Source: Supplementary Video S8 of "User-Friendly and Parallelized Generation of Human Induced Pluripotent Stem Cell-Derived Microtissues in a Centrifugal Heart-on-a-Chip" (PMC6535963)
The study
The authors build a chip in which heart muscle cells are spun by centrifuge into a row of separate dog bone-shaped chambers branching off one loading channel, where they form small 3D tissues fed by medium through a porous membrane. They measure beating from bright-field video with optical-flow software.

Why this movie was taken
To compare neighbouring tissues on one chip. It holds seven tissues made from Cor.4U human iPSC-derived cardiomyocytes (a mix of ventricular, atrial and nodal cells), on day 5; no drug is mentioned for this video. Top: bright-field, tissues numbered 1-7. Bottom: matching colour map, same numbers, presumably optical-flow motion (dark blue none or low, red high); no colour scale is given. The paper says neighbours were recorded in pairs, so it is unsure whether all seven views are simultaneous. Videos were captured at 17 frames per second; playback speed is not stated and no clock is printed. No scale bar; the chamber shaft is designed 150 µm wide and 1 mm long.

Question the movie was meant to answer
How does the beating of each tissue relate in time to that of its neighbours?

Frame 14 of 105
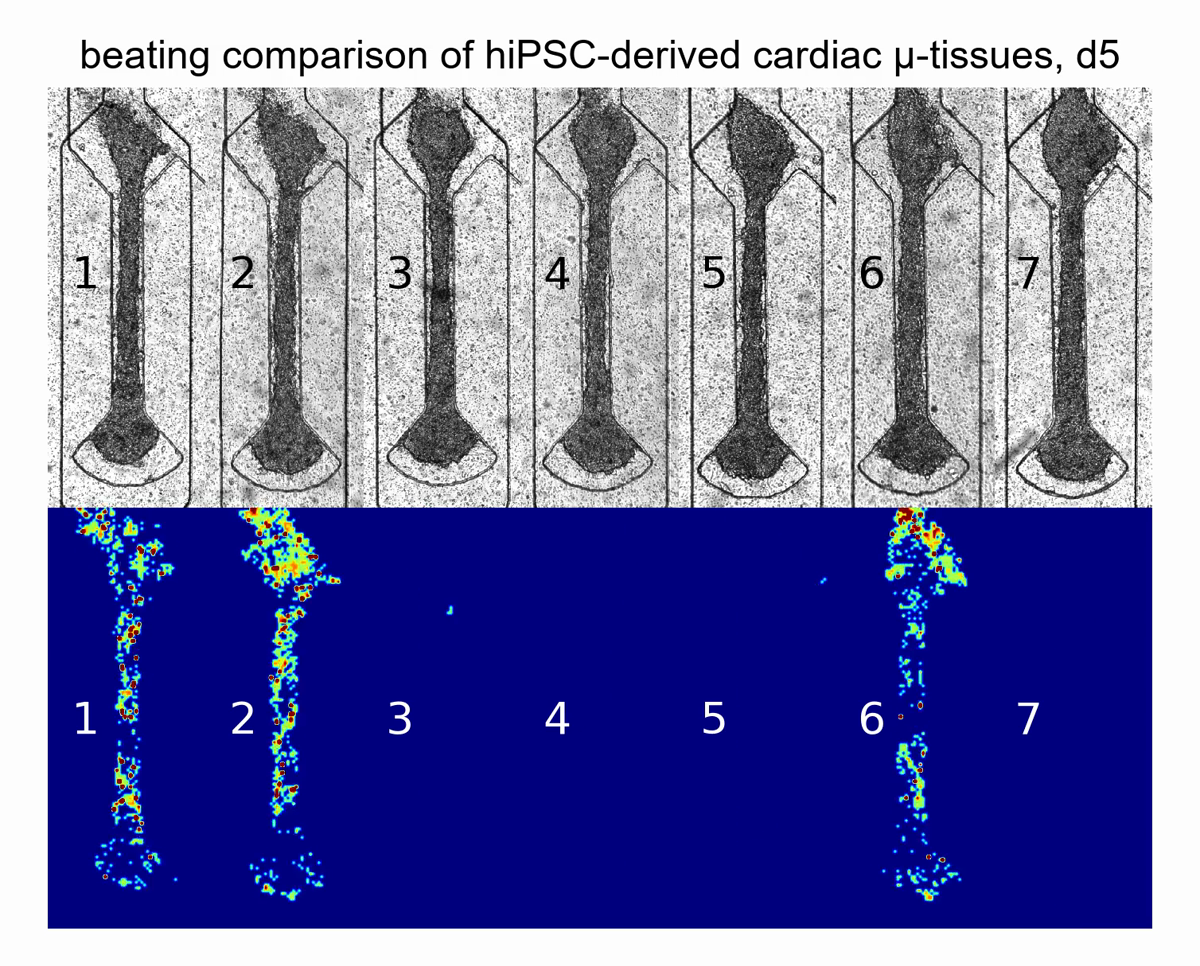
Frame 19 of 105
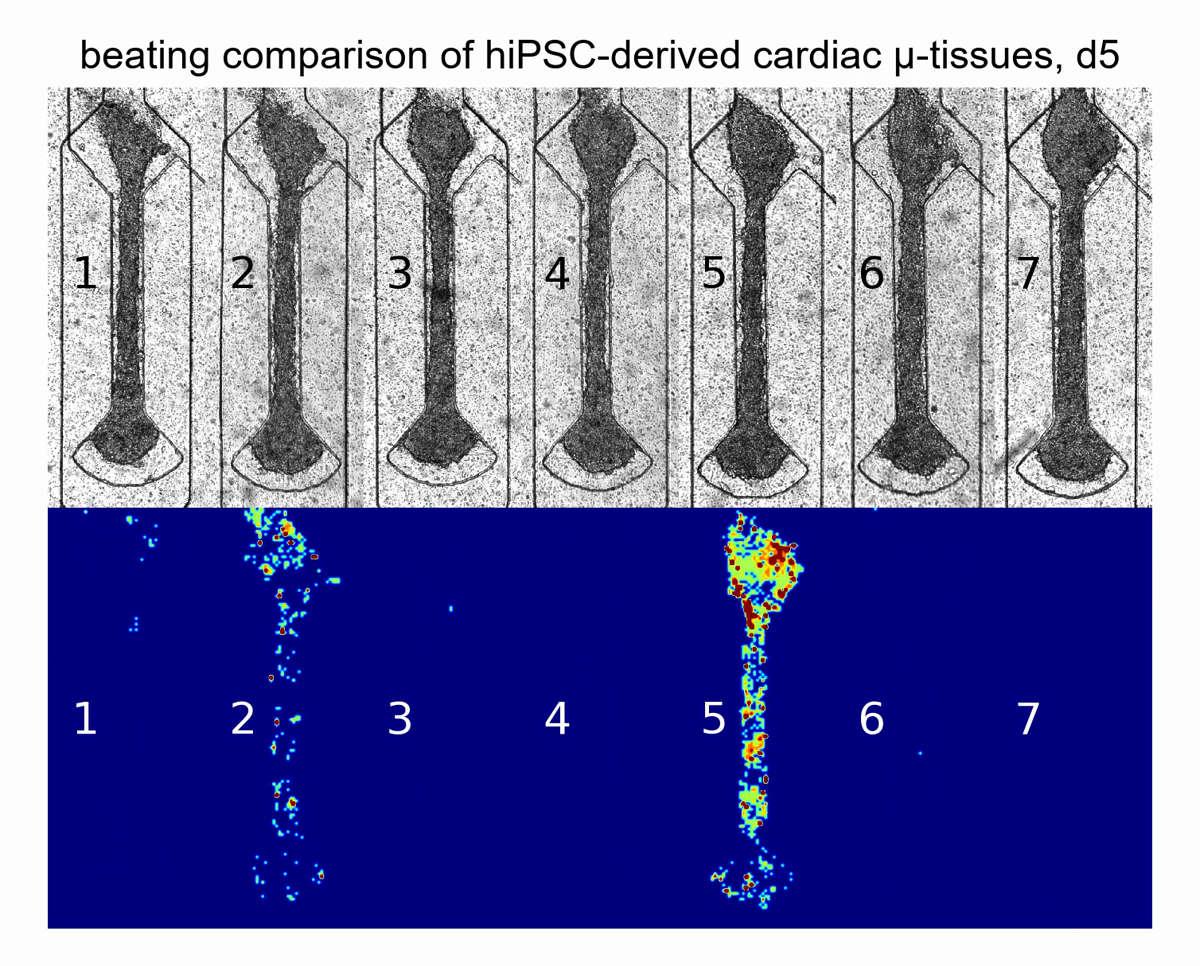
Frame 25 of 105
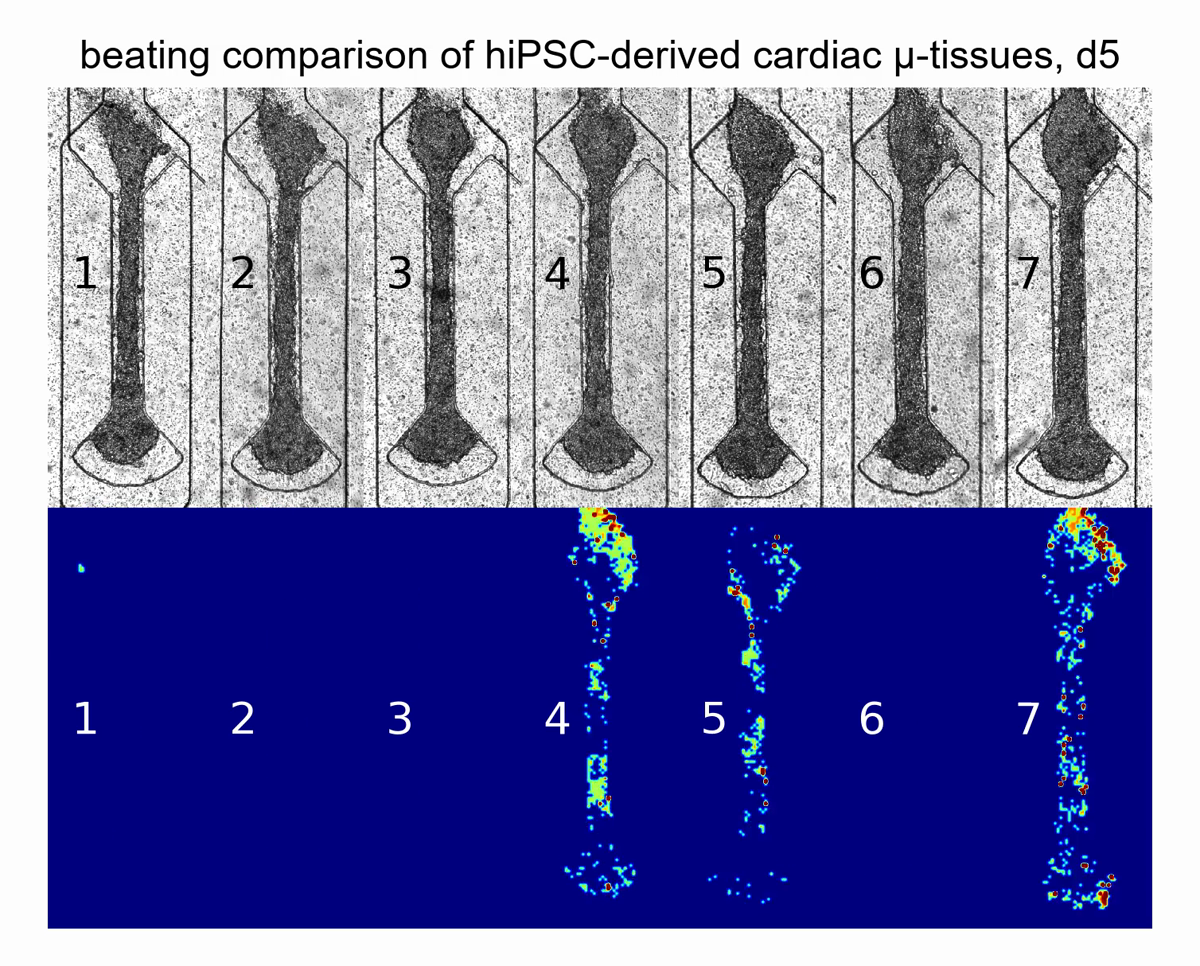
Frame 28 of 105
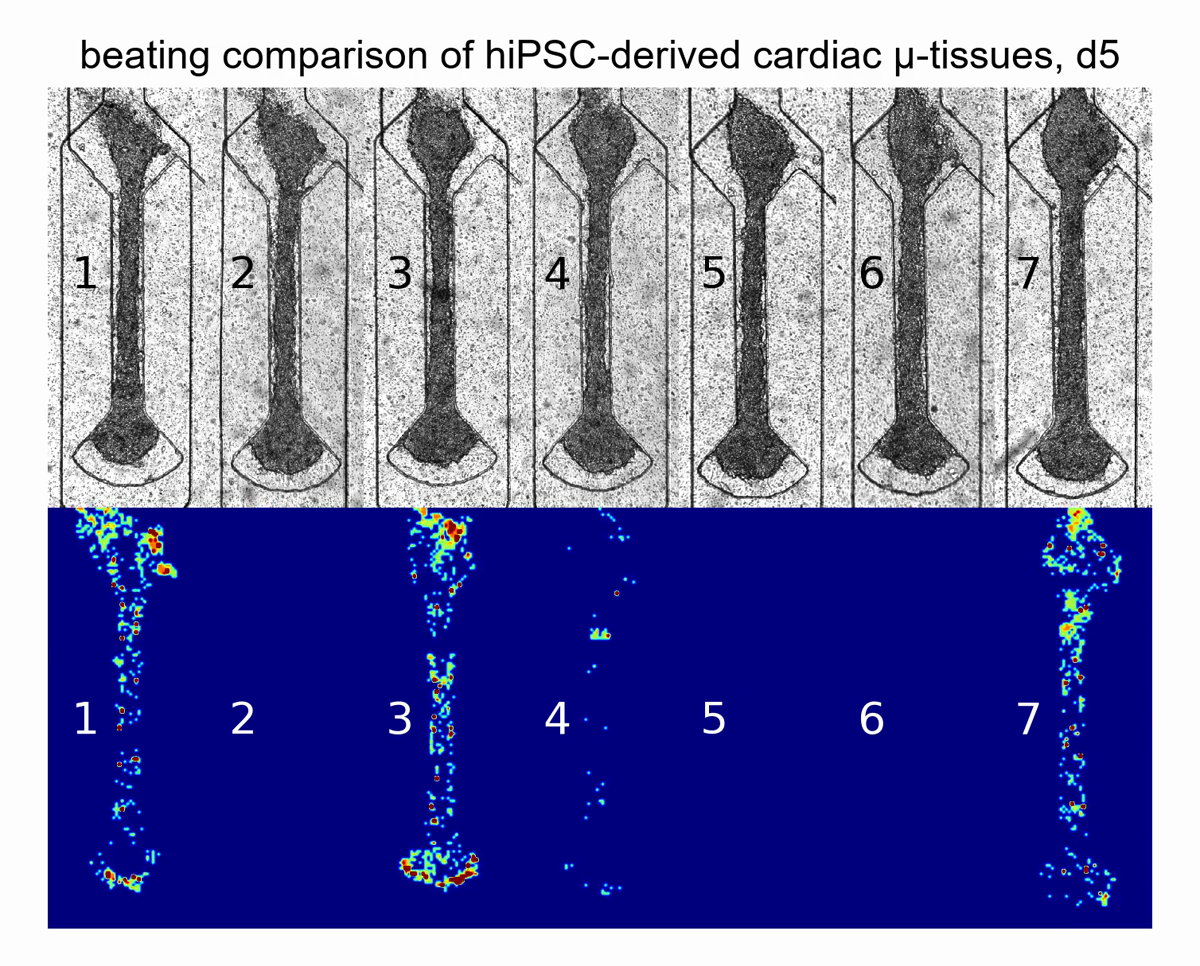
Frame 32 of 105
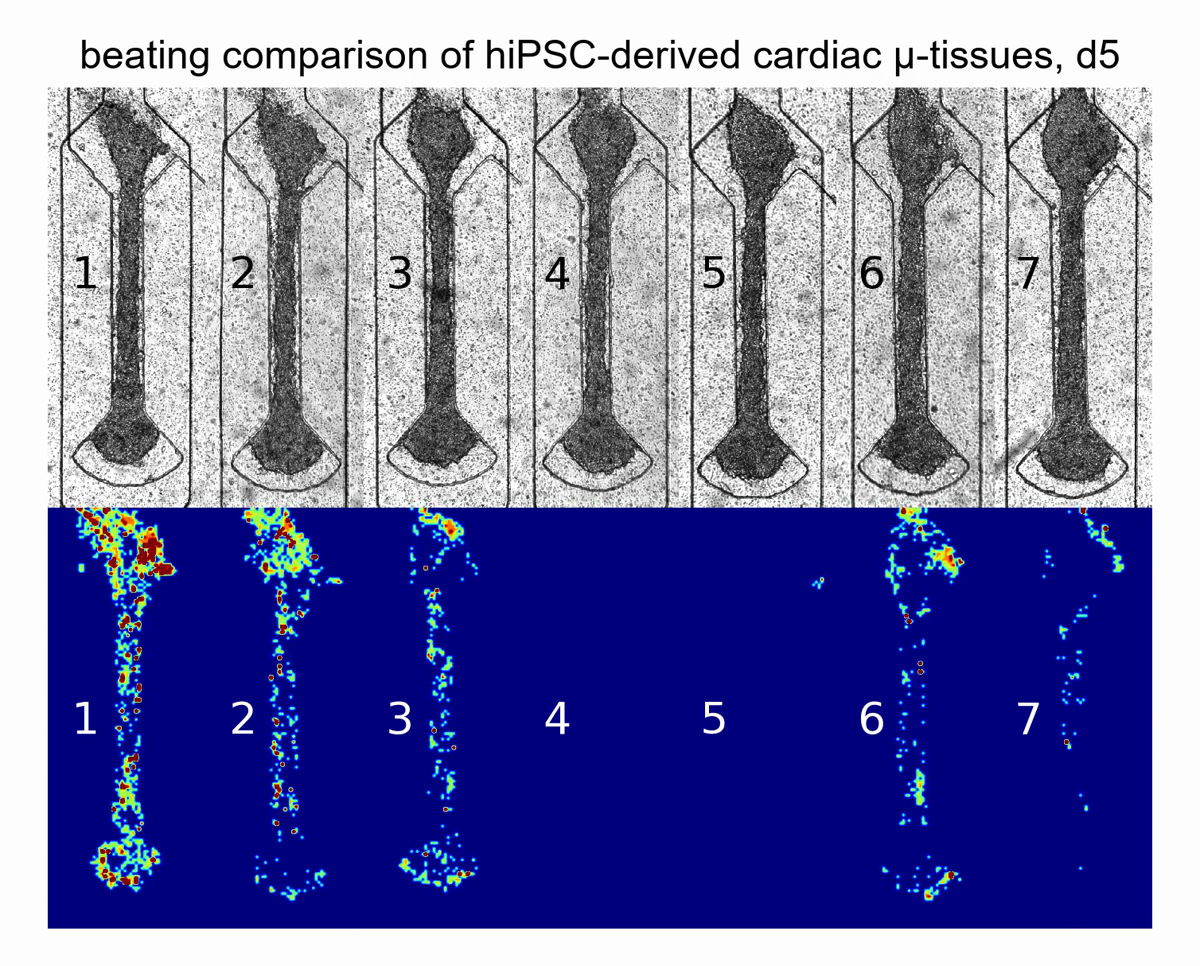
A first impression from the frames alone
A loose clump beats on its own clock beside tissue 5 and has drifted into step with it by the last frame. Seen: motion recurs at one fixed spot in runs of frames: 12-18, 32-38, 48-54, 69-75, 87-93, and again at 105. That is a cycle of about 19 frames, against about 22 for tissue 5. The clump's start slides from about 14 frames after 5's onset to about 10, 8 and 4. At frame 105 both show their first motion in the same frame, which the earlier notes did not record. Each clump event lasts at least six frames, close to a full tissue beat, so a brief passive jolt is unlikely. Both lie in one view, so unlike the other comparisons this one does not depend on whether the views were simultaneous. Inference: the clump contains pacing cardiomyocytes, and neither shared medium nor the neighbour's motion locks it. Established knowledge: electrical spread in heart muscle normally needs cell contact and gap junctions. The movie ends at the alignment, exactly where any weak interaction would show most.

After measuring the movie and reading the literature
A stray heart-cell clump keeps its own beat
One tiny loose clump beside a lab-grown heart tissue twitches about every 19 frames while the tissue beats every 22, and their matching start in the last frame is what two separate clocks would give, with no sign of locking.

Cell type and electrical contact cannot be tested in this movie, and the claim concerns one clump beside one tissue over about 6 s.

Beside the channel-side knob of tissue 5 lies a small granular object, roughly 60 µm across by inference from the chamber design. The first reader saw it as recurring dots in the motion map. The bright-field half shows the motion is real: the object deforms in 5 of 5 events, while 6 of 6 control patches do not follow it. All five have separate contraction and relaxation peaks, like the tissues.

It keeps its own time. Clump onsets fall at frames 11, 31, 48, 68, 87 and, by a single map block, 105: a mean interval of 18.8 frames. Tissue 5 cycles at 22 and tissue 6 at about 23.2. In 3 of 4 whole tissue-5 strokes the clump is still at the peak; in the fourth it is finishing its own beat. It is therefore not being tugged. I take it for a stray cluster of self-pacing cardiomyocytes, about 85% likely.

The claimed drift into step adds little. Lines through the earlier beats predict onsets at 105.7 for the clump and 105.0 for the tissue, so independent clocks already give the match. Phase advances per clump beat are 0.91, 0.77, 0.91, 0.86 and 0.82 of a tissue cycle. Clump intervals show no dependence on tissue phase (p=0.92). That test would catch a pull of 3 frames 97% of the time but a pull of 1 frame only 27%, and it samples no phases near alignment. Against coincidence, a last-beat match arises in just 9% of random-phase simulations, and both objects are still at rest in the bright-field at frame 105. Weak coupling remains open.

A second loose object, left of tissue 1, pulses every 4.9 frames against 17.4 for tissue 1; its nature is unknown. None of the five other movies opened frames a comparable clump.

The paper reports unsynchronised whole neighbours and plots them in Fig 6; Fig 7 also treats whole tissues. What I read mentions no beating satellite and says the channel between tissues is free of cells after proper loading. A side finding is that panels 1 and 2 run faster in the movie than Fig 6 allows, so timing across panels is unsafe; panels 5 and 6 agree with the figure.

The biology is established. In PMC8178324 separate clusters beat at their own rates before contact, the smaller faster and less regular, as here. Only the setting is new.

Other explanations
1. Weak coupling starting to lock. For: same-frame onset at 105; 9% by chance from random phases. Against: extrapolation predicts it; no phase-dependent intervals. Pulls under about 2 frames not excluded. About 8%.
2. Passive drag by tissue 5. Against: 3 of 4 strokes leave the clump still, own period. About 2%.
3. Driven by tissue 6 or another panel. Against: tissue 6 cycles at 23.2 frames; 0 of 7 panels has 18.8. A source outside the view, such as flow, cannot be excluded but should also move neighbouring material; control patches are still. About 3%.
4. Optical-flow or compression artefact. Against: deformation in bright-field, 6 of 6 control patches unaffected. About 2%.
5. Thin strands to tissue 5 with failed conduction. Faint material lies in the gap. Not separable from full separation; included within the best explanation.

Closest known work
Nearest: PMC8178324 (opened). Two hES cardiomyocyte clusters before contact beat at 1.97 ± 0.09 s (large) and 1.21 ± 0.31 s (small), then synchronise on contact. Same: separate neighbours, the smaller faster and less regular. Left as new: only the setting, a stray clump about 40-60 µm from a chip tissue in a shared medium.
PMC8313529 (opened): uncompressed cardiac spheroids beat independently at 0.86 and 1.54 Hz, one overtaking the other in phase; compression synchronises them. Differs: about 320 µm spheroids between plates.
PMC517946 (opened): isolated rat myocytes beat independently, synchronised 90 min after contact. Differs: single cells.
PMC5684290 (abstract only): fluctuation falls with cell number, consistent with a jittery clump.

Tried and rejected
Rejected: locking as an explanation for frame 105; drag; tissue 6 as driver; map artefact. A wider clump box gave false counts at 40, 62 and 84 from tissue 5's own edge; narrowing it removed them. The background count in a check was dominated by tissue and labels, so gap strips replaced it. My first draft miscounted those strips and gave tissue 5's intervals as 22.0-22.1; they are 22.0-22.2 (n=3).
Against or limiting: frame 105 is one block, lost at higher thresholds; 9% chance alignment; bright-field at the clump is raised in frames 1-4 (5.0 falling to 2.9) while tissue 5 relaxes, though wider control patches also start high; small rise to 2.2-2.3 at frames 67-70 before or at a clump beat; one short clump interval (17). Panels 1 and 2 cycle at 17.2 and 16.5 frames, about 59 and 62 bpm at 17 fps, against 45.6 and 46.2 in Fig 6, so panels do not share one frame rate and cross-panel timing is unsafe. Panels 5 and 6 match the figure at about 16.6 fps. S4 side bodies could not be used. Checks failed and were rerun.

